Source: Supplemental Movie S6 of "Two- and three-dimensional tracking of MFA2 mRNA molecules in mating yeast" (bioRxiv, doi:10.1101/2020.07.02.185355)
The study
The authors film fluorescently tagged mRNA granules in living budding yeast (Saccharomyces cerevisiae) treated with the mating pheromone α-factor, which makes cells grow a protrusion called a shmoo. They track the granules and test what factors take part in their movement.

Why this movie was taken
It adds a marker of processing bodies (cytoplasmic RNA-protein granules) to the mRNA label. Strain ySA22 carries MFA2 mRNA tagged with U1A binding sites and seen through U1A-GFP (green), and Dcp2p-RFP, a processing body protein (red); overlap looks yellow. Cells had 3 nM α-factor for 2 h before filming. Two-colour 2D fluorescence microscopy, one image about every 5 s for 155 s; green and red were taken 2.5 s apart. Single panel; the shmoo is not labelled. Elapsed time is at bottom left, scale bar 5 µm. Coloured line segments are the software track of one chosen granule, coloured by time (bar at bottom right).

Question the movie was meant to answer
How do the MFA2 mRNA and Dcp2p signals relate to each other in position and movement over time?

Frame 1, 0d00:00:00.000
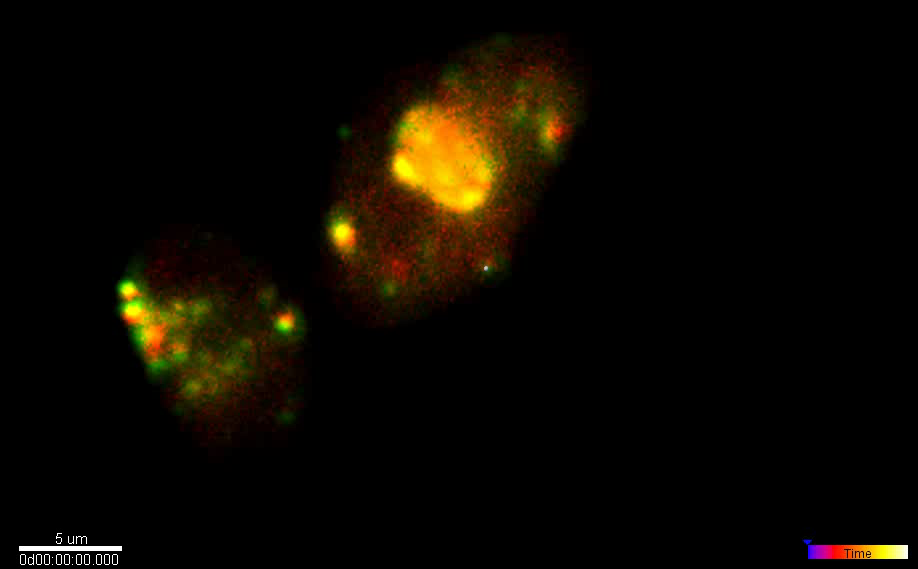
These are pheromone-treated MATa yeast cells, whose MFA2 mRNA encodes the precursor of a-factor, the mating signal they secrete toward a partner. Earlier work shows that pheromone polarises actin and secretion toward a growing shmoo and also stimulates foci rich in processing-body proteins, including the decapping enzyme's catalytic subunit Dcp2p [PMC4589538]. Such granules are thought to be sites of storage or decay [PMC7072924]. The movie asks whether MFA2 mRNA and Dcp2p travel as one particle or merely meet.

At the start, both cells already hold MFA2 mRNA in discrete granules, mostly near the cell edge, and the smaller cell has a cluster along one flank. The brightest granules also contain Dcp2p: the two signals largely overlap, with centres up to about 0.3 µm apart in isolated granules and about 0.5 µm in the cluster. The offset points different ways in different granules, which argues against a simple camera misalignment, though movement during the 2.5 s between channels could contribute. Fainter mRNA spots show little Dcp2p, so association is not obvious everywhere. The tracked granule, a dim one, sits near the larger cell's periphery.

The larger cell's roughly 5 µm body, bright in both channels, is too big for a granule. It is probably a vacuole or autofluorescent material, so its overlap is not evidence of mRNA–Dcp2p association.

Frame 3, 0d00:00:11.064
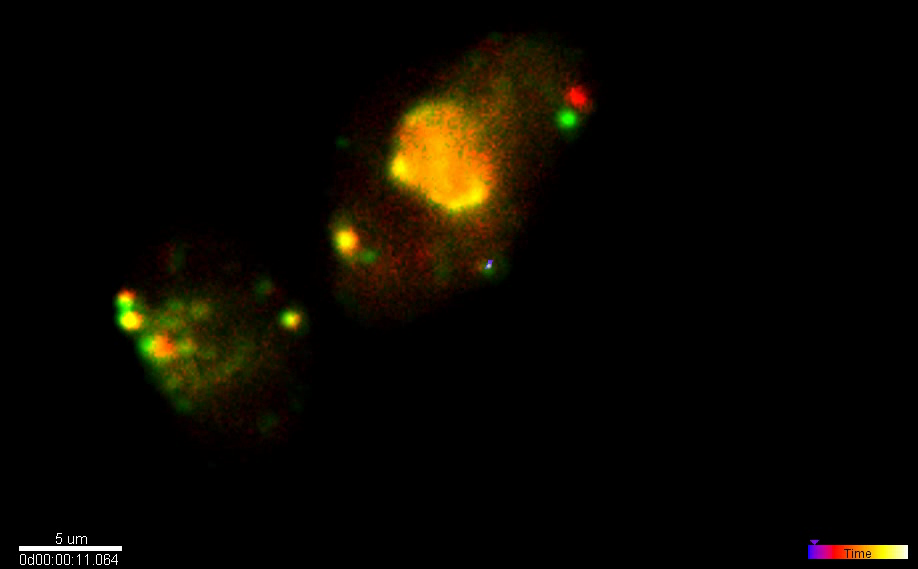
MFA2 mRNA and Dcp2p now occupy clearly separate positions at one end of the larger cell, while other granules keep both. There, a blurred mixed patch gives way to two compact spots about 1 µm apart, one mRNA and one Dcp2p. The mRNA may have left a processing body, or two bodies that were merely close may have drifted apart. However, the spots are also sharper, so particles may have moved into focus. A single particle moving at about 0.4 µm/s during the 2.5 s between channels would look the same. Registration error or whole-cell drift is unlikely, because the granule on the cell's opposite flank still overlaps.

In the smaller cell, the granule facing its neighbour overlaps more fully than before, so the offset varies over seconds. The clustered granules stay on their flank. The tracked granule moves only about 0.3 µm, consistent with confinement or slow diffusion near the periphery.

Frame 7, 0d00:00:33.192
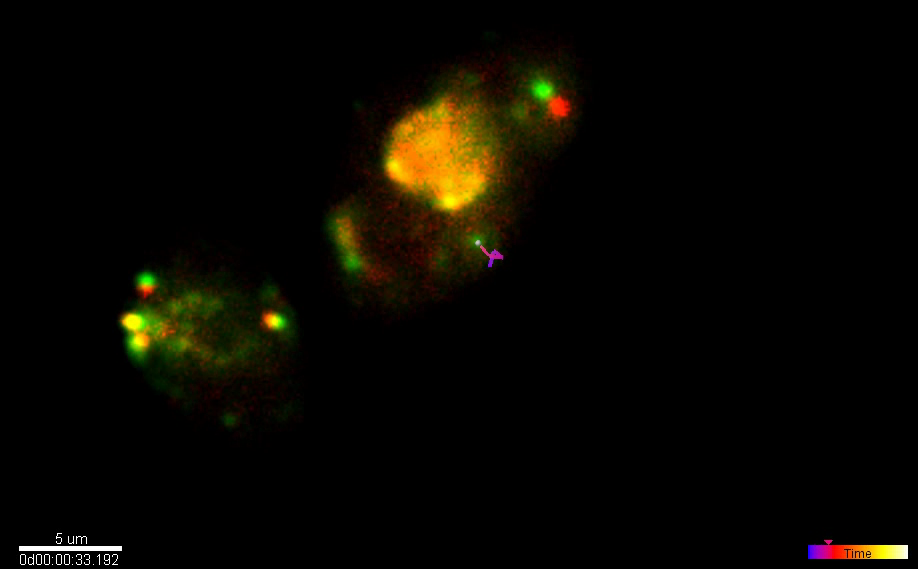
MFA2 mRNA and Dcp2p seem to stay together as shifting pairs rather than parting for good. At the larger cell's far end, the two signals sit about 1 µm apart, come together by 22 s with Dcp2p brighter, and separate again by 33 s with their order reversed. The smaller cell's uppermost granule also reverses, and the granule facing its neighbour merges fully at 22 s, then shows a slight 0.25 µm offset as it moves inward. This weakens my earlier suggestion that the mRNA had left a processing body. A tumbling or loosely tethered pair would explain it, as would one mobile particle caught at two positions 2.5 s apart; the frames cannot separate these.

On the larger cell's flank, the compact double-labelled granule becomes a dimmer streak about 3 µm long in both markers, probably through motion, defocus or several particles spreading along the edge.

The tracked granule doubles back, then moves roughly 1.4 µm inward, so it is less confined than I inferred, although diffusion could still account for this.

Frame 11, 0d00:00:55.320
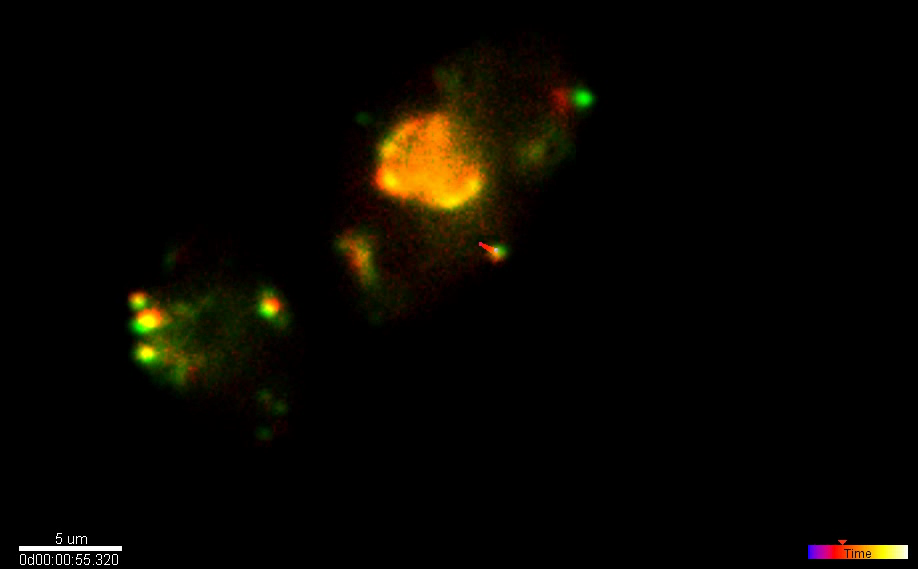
The tracked MFA2 mRNA granule now clearly carries Dcp2p, so its earlier dimness was probably partly a matter of focus. A compact Dcp2p spot lies beside the mRNA at 44 s and overlaps it by 55 s, as the granule moves about 1 µm back outward. Both signals brighten, which fits a processing body entering the focal plane; Dcp2p recruitment or an encounter between particles is also possible.

At the larger cell's far end, mRNA and Dcp2p shift together by more than 1 µm by 44 s, stronger evidence for travel as a pair. By 55 s they are again about 1 µm apart, with their order reversed and Dcp2p dimmer, so any link is loose or changes orientation.

In the smaller cell, the flank granules split with mRNA outermost, then largely overlap again. The granule facing its neighbour is offset the opposite way at 44 s, ruling out a uniform camera shift. Repeated re-pairing favours lasting association, though motion between channels still limits the reading.

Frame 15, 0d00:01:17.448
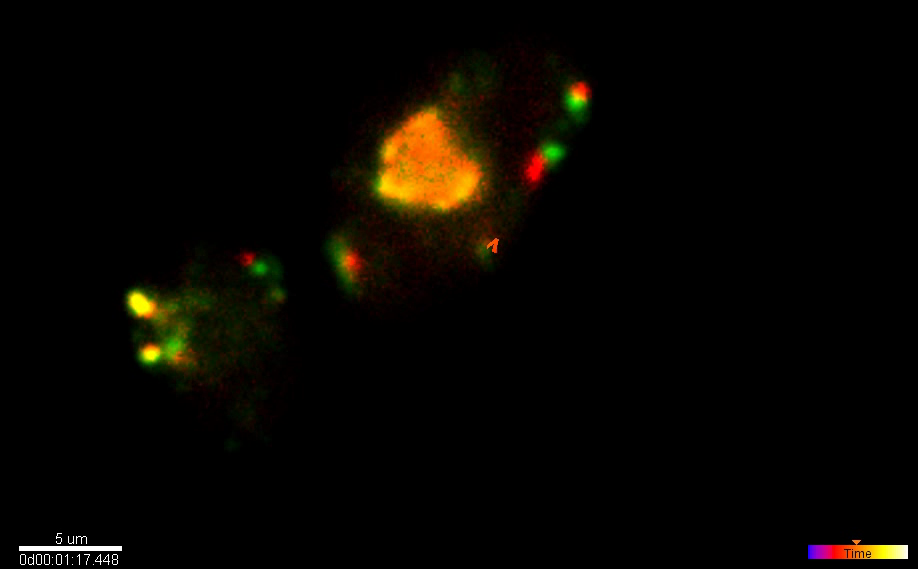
MFA2 mRNA and Dcp2p keep meeting and separating as neighbouring particles, and the larger cell's far end now holds two such pairs. The markers form a partly overlapping patch there at 66 s; by 77 s, one pair lies at the tip and another about 3.5 µm along the edge, its two signals about 1 µm apart. One cluster may have split, but a blurred patch already lay near the second site at 55 s, so a body entering focus is equally plausible. I may therefore have followed more than one body as a single pair here.

In the smaller cell, the two upper flank granules join into one elongated, strongly double-labelled body that lasts to 77 s, through fusion, docking or overlap in depth. Facing the neighbour, a separated pair lies about 1.6 µm along the edge at 77 s from the granule's place at 66 s. A fainter spot carrying both markers remains at that earlier place, so the granule may have stayed and dimmed while a second body came into focus.

The tracked mRNA has Dcp2p about 0.8 µm away at 66 s rather than on it. By 77 s the mRNA is dim and the tracking gives it no current position, more likely because it left focus than because it disassembled.

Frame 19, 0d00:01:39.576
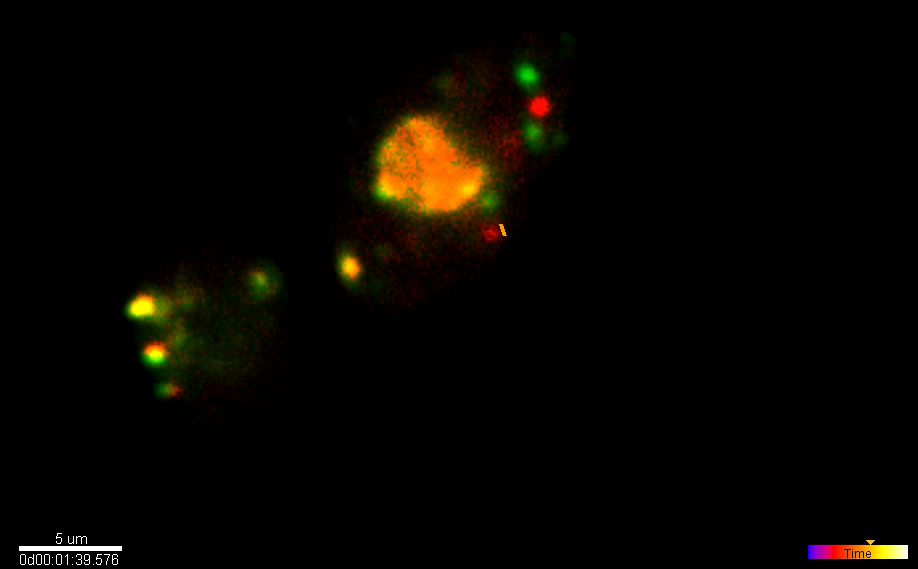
MFA2 mRNA and Dcp2p overlap best where granules stay put and separate where they move, so much of the apparent splitting may be motion during the 2.5 s between channels. On the larger cell's flank facing its neighbour, the diffuse streak becomes a compact double-labelled granule by 88 s and remains so at 99 s. The smaller cell's two bright flank granules also barely move and keep both markers. This weakens my earlier preference for loosely tethered pairs.

At the larger cell's far end, the tip pair is still touching at 88 s, while the inner site shows a Dcp2p spot about 1 µm from mRNA on either side. By 99 s one compact Dcp2p spot again lies between two mRNAs, 1.3 and 1.6 µm away, but a second, blurred Dcp2p patch sits about 1 µm inward of the nearer mRNA. Two bodies, one with its Dcp2p out of focus, therefore account for the spots without exchange of partners. Motion near 0.6 µm/s could explain the widest gap.

The track moves about 1.3 µm toward the far end by 88 s. It has no current position at 99 s, when a Dcp2p spot lies beside the end of the path and the nearest mRNA is about 1.6 µm from that Dcp2p, so the tracked particle's identity is now uncertain.

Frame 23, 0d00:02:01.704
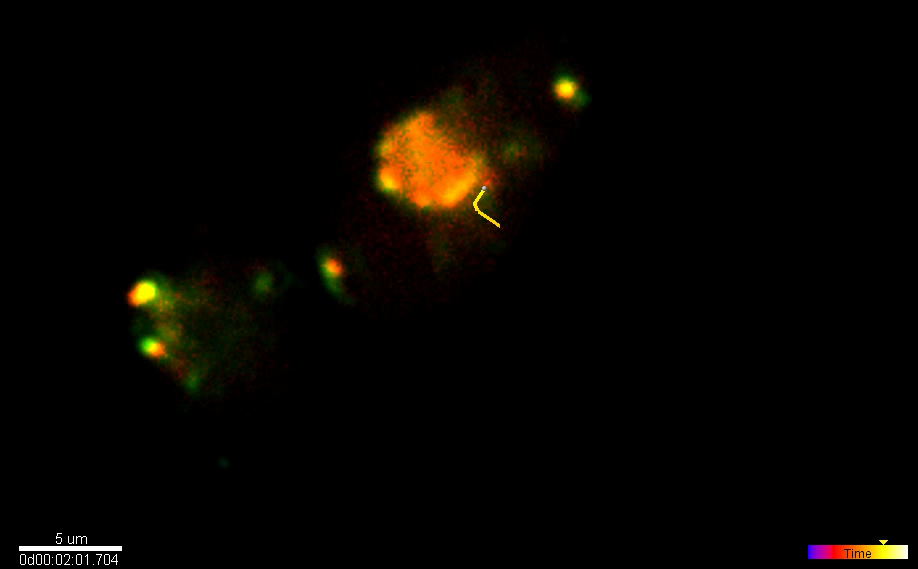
MFA2 mRNA and Dcp2p close up again at the larger cell's far end, so their wide spacing at 99 s was not a lasting loss of partners. By 110 s two mRNA and two Dcp2p spots are present, one pair touching and the other about 1.2 µm apart. By 121 s a single compact granule carries both markers, with faint mRNA beside it. The second pair may have fused with it or left focus; a blurred patch carrying both markers about 4 µm away favours defocus.

In the smaller cell, the two bright granules persist with little net movement, yet Dcp2p sits on opposite sides of them. This tempers my emphasis on motion: mRNA and Dcp2p may occupy different parts of one body. Facing the neighbour, Dcp2p stays compact while an mRNA tail spreads along the edge, hinting that the two can distribute differently.

The track moves about 1.4 µm inward, then about 1.1 µm along the large bright body, perhaps having switched to the mRNA already there.

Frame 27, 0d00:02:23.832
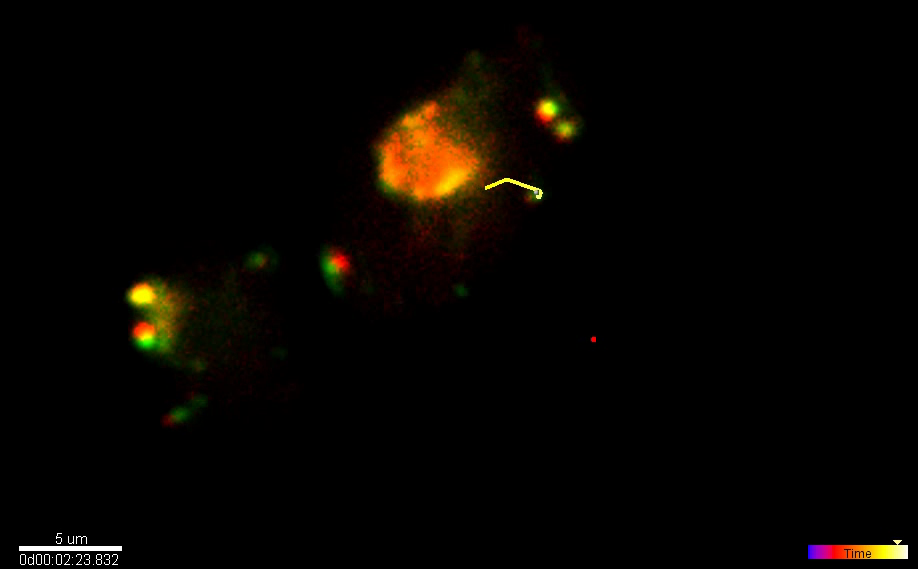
MFA2 mRNA and Dcp2p re-form close pairs rather than separating for good, and the larger cell's far end again holds two processing bodies. At 132 s the tip granule's signals lie slightly offset, while a Dcp2p spot with faint mRNA about 1 µm away appears along the edge, near the earlier blurred patch. By 144 s two double-labelled granules sit about 1.3 µm apart. The second body had therefore more likely left focus than fused, though either granule's identity is uncertain.

In the smaller cell, the upper flank granule stays merged while its neighbour splits. A pair appearing further along the edge at 132 s has reversed its order by 144 s. Facing the neighbour, Dcp2p lies inward of the elongated mRNA. A faint spot elsewhere in the larger cell carries mRNA without detectable Dcp2p, so association remains selective.

The track jumps nearly 3 µm outward to a dim mRNA spot with a little adjoining Dcp2p, then stalls there. This could be a fast run or another switch of particle.

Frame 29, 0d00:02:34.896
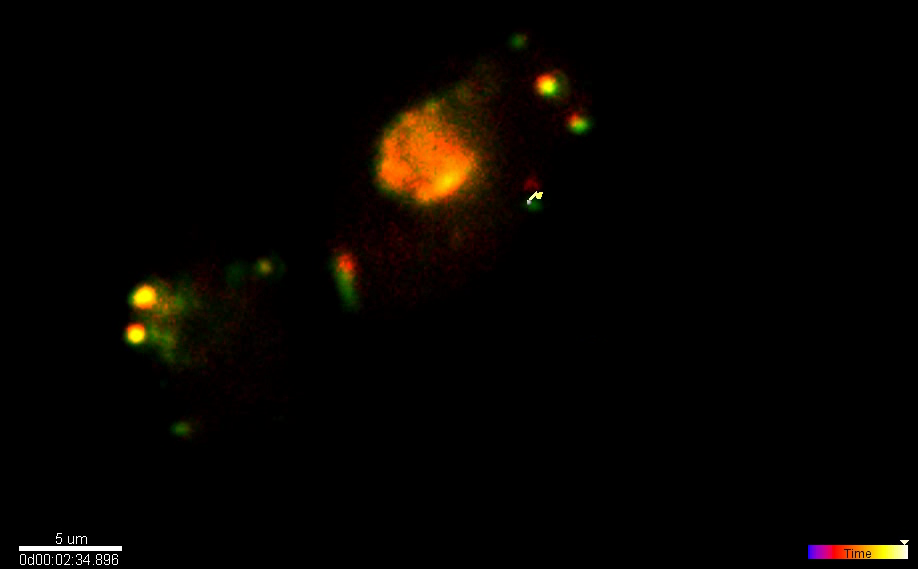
MFA2 mRNA and Dcp2p end the movie still associated, and the larger cell's far end clearly holds two bodies. They move from about 1.3 to 2.4 µm apart and each keeps both markers, so each mRNA probably travels with its own Dcp2p. A faint spot beyond them is mostly mRNA, as is the one further along the smaller cell's edge, but both also carry weak Dcp2p, so here the balance between the markers differs rather than their association being absent.

In the smaller cell, the flank granule that had split is again compact and double-labelled, as is its neighbour. These nearly stationary granules are the strongest evidence for shared particles.

The tracked mRNA shifts only about 0.7 µm, with faint Dcp2p about 1 µm away, so neither a sustained run nor a stable partnership is shown. Across the larger cell, mRNA lies on roughly the same side of Dcp2p, so a shared shift between channels may contribute. However, the offsets differ in size, and on the flank facing the neighbour mRNA forms a 2 µm tail behind Dcp2p, suggesting that the markers can distribute differently.

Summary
Pheromone-treated yeast need MFA2 mRNA to make the precursor of a-factor. Earlier work shows that pheromone stimulates foci rich in processing-body proteins such as Dcp2p [PMC4589538]; processing bodies may store or degrade transcripts. Here both cells carry a few bright granules, mostly near the cell edge, containing both markers; several fainter mRNA granules show little Dcp2p.

At the larger cell's far end, the markers separate by about 1 µm at 11 s, meet at 22 s and separate in reversed order at 33 s. Two pairs are visible at 77 s, one compact double-labelled granule at 121 s, and two again at 144–155 s, probably because one body left focus. In the smaller cell, flank granules rearrange early, then two bright ones persist from 77 s with limited net movement and mostly overlapping markers. The tracked granule wanders with reversals; the tracking loses its position at 77 and 99 s, and its identity is uncertain thereafter. No transcript delivery, decay or directed transport is demonstrated, and growth toward a partner cannot be judged.

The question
The movie answers this partly. MFA2 mRNA and Dcp2p repeatedly share the brightest granules or lie beside each other, and they tend to change position together. Leaving out the lingering flank granules, bright Dcp2p spots lie a median 0.3 µm from the nearest mRNA in the same image, but 0.7–1.0 µm from mRNA in the image 11 s before or after. The smaller cell's flank granules at 77, 88 and 155 s, and the larger cell's tip granule at 121 s, show the clearest overlap. The two far-end bodies, double-labelled at both 144 and 155 s, support shared movement. Association is not universal: a faint mRNA spot at 132–144 s has no detectable Dcp2p, while the faint spots at 155 s carry a little.

The separations at 33 and 77 s do not prove dissociation. Far-end granules shift about 1.1–1.4 µm in 11 s; for diffusive movement this predicts roughly 0.5–0.7 µm in the stated 2.5 s between markers, close to the typical far-end offset of 0.65 µm. The film shows a new image only every 11 s, so partners cannot be followed continuously. Overlap in 2D cannot prove physical binding. RNA-tagging arrays can also alter mRNA production and stability, as found with the related MS2 system [PMC6504908], so the tagged transcript may not behave exactly like the native one.

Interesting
Mobility differs within a cell: the smaller cell's flank granules linger while particles facing the neighbour shift. The former may be anchored at the cortex or trapped beside organelles. I am moderately confident of the difference, less so of the cause. Simultaneous 3D tracking with membrane, ER and actin markers, plus actin disruption, would test it.

On the larger cell's flank facing its neighbour, mRNA stretches into a tail of about 2 µm beside more compact Dcp2p at 155 s, after a smaller tail at 121 s. The markers may occupy different subregions, or mRNA may extend along a membrane. Confidence is low to moderate, given motion blur. Simultaneous super-resolution imaging and fixed-cell single-molecule FISH would test this.

Diffuse Dcp2p signal fades about four- to fivefold in the larger cell between 0 and 77 s, but diffuse mRNA label fades too and the brightest granules are too saturated to show whether they gain or lose signal. Bleaching is therefore the likeliest cause, and recruitment of Dcp2p into granules is unsupported. Bleach-corrected 3D intensity measurements and FRAP could test it.

